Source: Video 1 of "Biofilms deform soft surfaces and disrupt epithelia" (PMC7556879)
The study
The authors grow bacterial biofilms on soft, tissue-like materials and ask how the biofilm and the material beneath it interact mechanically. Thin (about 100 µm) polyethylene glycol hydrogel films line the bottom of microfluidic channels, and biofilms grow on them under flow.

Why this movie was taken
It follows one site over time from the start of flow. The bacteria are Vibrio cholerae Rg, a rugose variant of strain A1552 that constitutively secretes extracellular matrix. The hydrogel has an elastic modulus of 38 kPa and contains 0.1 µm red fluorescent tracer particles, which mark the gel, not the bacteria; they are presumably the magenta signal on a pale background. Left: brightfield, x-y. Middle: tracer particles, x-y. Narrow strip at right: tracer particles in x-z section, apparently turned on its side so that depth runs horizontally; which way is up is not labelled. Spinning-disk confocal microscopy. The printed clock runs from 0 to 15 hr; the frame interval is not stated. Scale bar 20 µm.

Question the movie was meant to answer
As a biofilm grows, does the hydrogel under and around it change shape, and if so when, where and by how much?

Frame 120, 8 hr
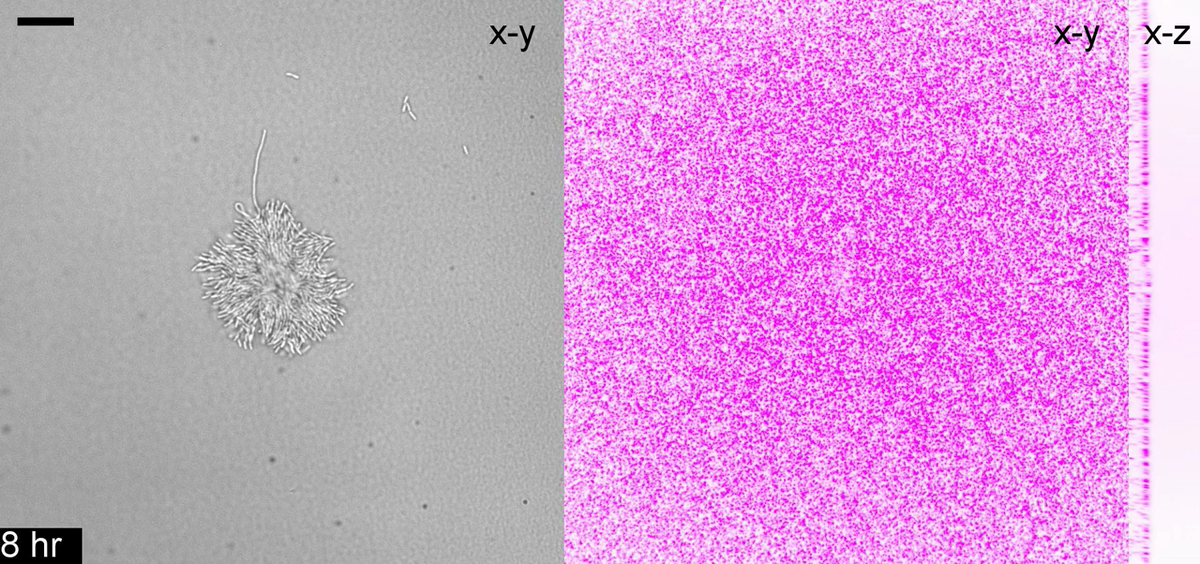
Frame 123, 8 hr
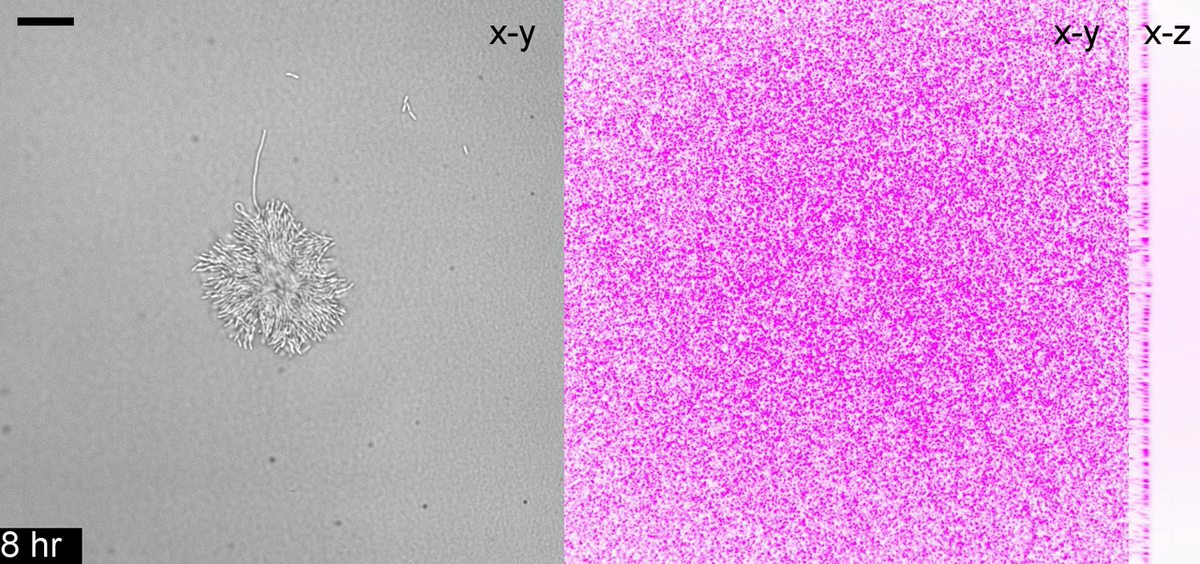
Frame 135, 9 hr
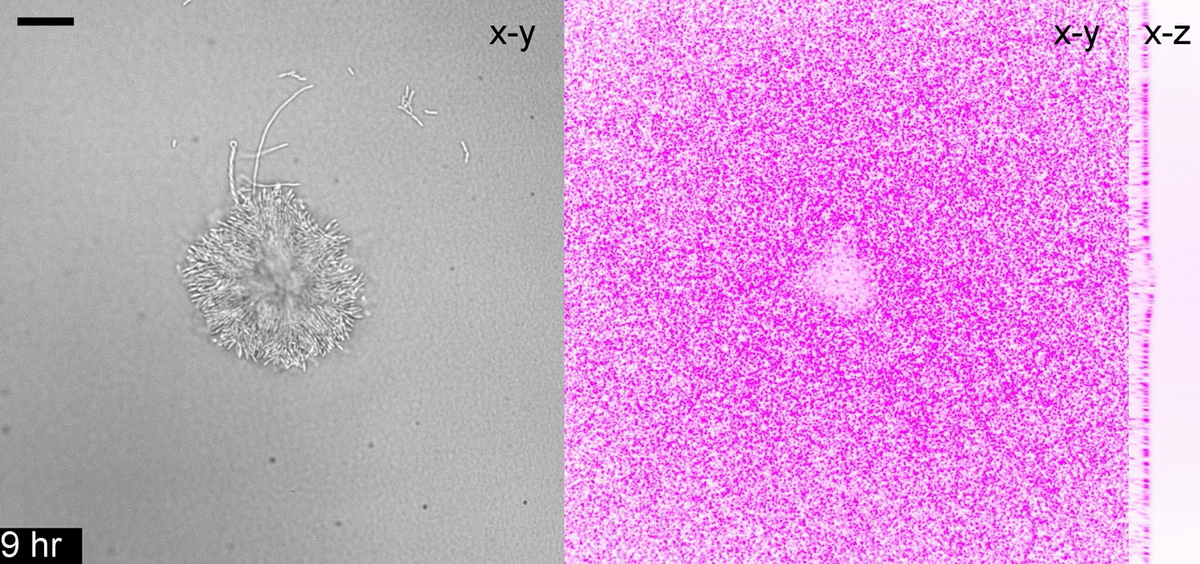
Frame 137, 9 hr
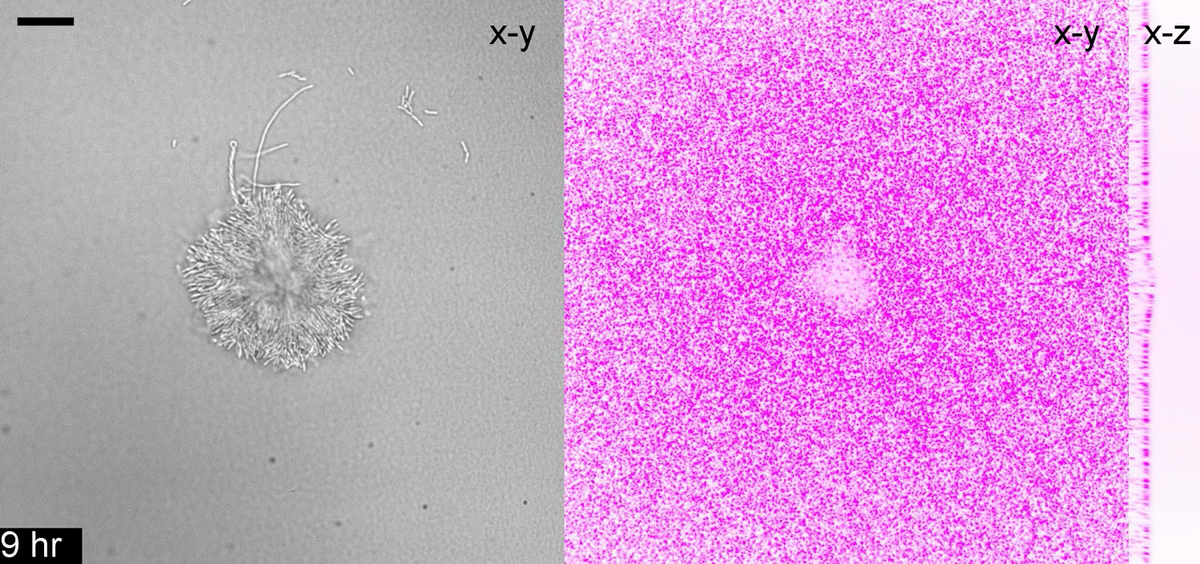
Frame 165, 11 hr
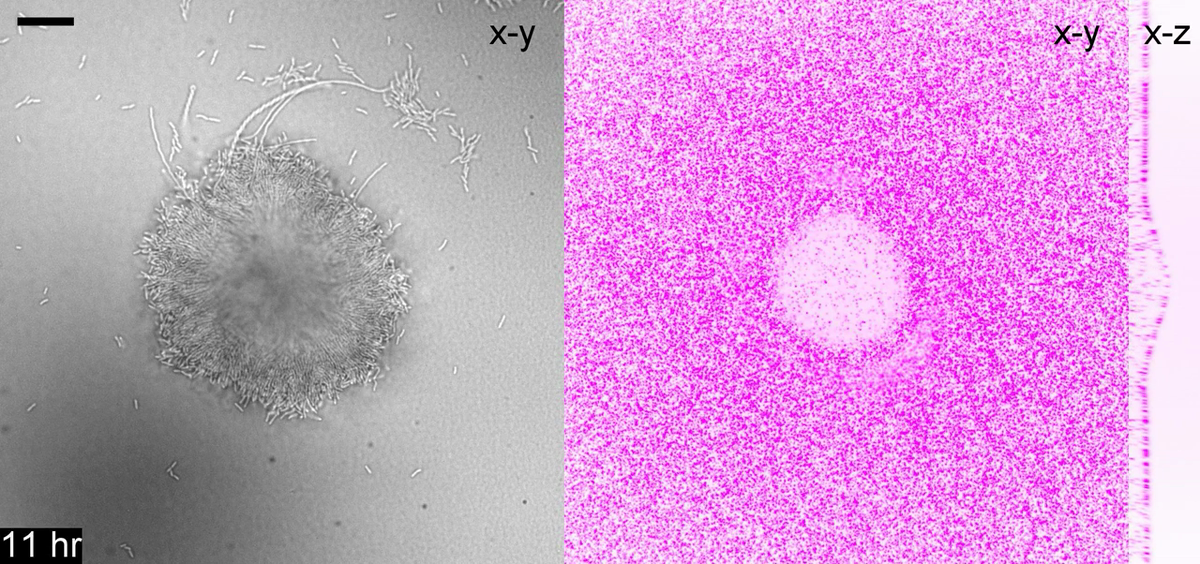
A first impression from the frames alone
The soft gel is lifted into a growing dome centred on the founding site, starting only after hours of flat growth. The frames show a flat tracer layer to 6 hr, an at most marginal shift at 7 hr, a bow of about 1 µm at 8 hr (colony about 57 µm wide), about 2.5 µm at 9 hr, about 8 µm at 11 hr and about 16-18 µm at 14-15 hr, if both axes share a scale. The apex stays at the founders' site. Sharp sparse tracers inside the depleted disc suggest the focal plane cuts gel interior, so the gel probably rises into the biofilm and is not pushed down. A mat only pressing on the gel would not lift it, so adhesion plus in-plane compression and buckling is the leading inference. Whether onset is a threshold or a smooth acceleration is unresolved at hourly sampling.

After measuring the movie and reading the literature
Growing biofilm pulls its soft gel upward
In this one biofilm, the soft gel underneath stays flat for about six hours and then rises into a dome about 17 µm high by 15 hours, which is the main result the paper already reports.

What this movie cannot show comes first. It holds one biofilm, 16 hourly images, no mutant or biofilm-free control and no measure of stress, so it cannot establish why the gel moves. The test I could run, for a critical size, was inconclusive.

What is seen is clear. A Vibrio cholerae biofilm grows on a soft gel, and the gel beneath its centre rises into a dome. The file's 239 frames contain 16 distinct images. The bump is present in 9 of 9 images from 7 to 15 hr and in 0 of 7 earlier ones. Height averaged over the centre is 0.05 µm at 6 hr, 0.23 at 7, 0.73 at 8, 1.9 at 9, 6.8 at 11 and 16.8 at 15 hr. At 6 hr the centre is no higher than gel beside the colony; at 7 hr it exceeds all 29 off-colony windows, though by less than one z-step. The dome widens from 15 to 56 µm and gains a shallow moat. Face-on, the tracer layer thins at the same place, with its centroid within about 2 µm of the founding cells on both axes, while an off-centre satellite position barely changes. The deepest pixel does wander sideways at 10-11 hr. Tracers fill the dome, so it is gel and not a gap.

The paper supplies the direction and most of the cause. Biofilm sits over the bump. Mutants lacking the cohesion protein RbmA or the adhesion protein Bap1 leave the gel flat, and the latter bend and detach. Restoring either gene restores the dome. Gel under this colony is dragged outward. Lifting by an adherent, compressed biofilm is therefore well supported, by the paper more than by the movie. Osmotic swelling, suggested for another species, is less likely but not directly tested.

True buckling is less certain. Over 13 hours a threshold line fits height against diameter better than a power law; dropping one unreliable diameter reverses that. This site does not distinguish a critical size from smooth acceleration. The authors report a critical diameter of 35 µm from about six biofilms and call the evidence consistent with buckling.

The finding is the paper's own: its text cites Video 1 for the lag and moat, Figure 2B appears to show this site, and a curve in Figure 2D is close to my heights. The nearest outside work is compression-driven wrinkling of V. cholerae colonies on agar. Nothing new remains beyond the hourly numbers, so interest is low.

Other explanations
1) Smooth lifting through growth-induced bending or differential growth, without an instability. For: the power-law fit wins once the 12 hr point is dropped. Against: it loses with that point, and the paper reports a common 35 µm onset in about six biofilms, though those curves also bend gradually. Not excluded; about 0.28.

2) Local osmotic swelling of the gel, the type of stress proposed for S. marcescens on polyacrylamide (PMC9802340). Not tested directly in the movie or the paper. Against: gel stays flat under bap1 and rbmA biofilms and moves outward under this one. About 0.06 as main driver.

3) Gel coming off the glass: films are covalently bound and the dome tracks founders and colony width. About 0.01.

4) Gel pushed down, or focus drift: Figs 1C, 2A and 4A show the bump entering the biofilm; far field moves at most 0.7 µm. About 0.01.

5) Optical distortion by the thick biofilm: could add a small error and was not measured. Against it as main cause: mutant biofilms over flat gel. About 0.02.

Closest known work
Nearest: PMC7556879, the source (opened). Same movie, same dome, lag and explanation. Left as new: nothing but my hourly numbers and the finding that this site alone cannot separate a threshold from smooth growth.
PMC6453567 (opened, passages): V. cholerae colonies on agar wrinkle and delaminate under compression, in one mode together with the substrate. Same mechanics; mm-scale, many wrinkles, not one dome.
PMC9208754 (opened, passages): P. aeruginosa under flow on PDMS buckles and delaminates, controlled by adhesion. The substrate is not domed.
PMC9802340 (opened, passages): S. marcescens colonies displace polyacrylamide gel, mostly inward and with little vertical motion; osmotic and poroelastic stress proposed; cites the source paper.
PMC8599862 (not opened; abstract): mechanical cell reorientation in V. cholerae biofilms.

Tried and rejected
Threshold claim: my first report leaned weakly on a threshold-linear fit; leaving out the 12 hr point reversed the ranking, so it is withdrawn. The fitted onset (53-55 µm) also disagrees with the paper's 35 µm and with the rise already seen at 47 µm.
First surface finder (outermost local peak) jumped to inner tracers from 12 hr and gave false dips; replaced. One script crashed. A rise of 0.3-0.4 µm by 4-6 hr in a check was whole-layer drift and vanished after far-field subtraction.
Automatic outlines took in streamers; fixed for 8-11 hr, not 12 hr; 13-15 hr diameters not obtained. Pale-disc sizes at 14-15 hr merge with the moat and were dropped.
The deepest thinned pixel drifts sideways at 10-11 hr; the centroid does not.

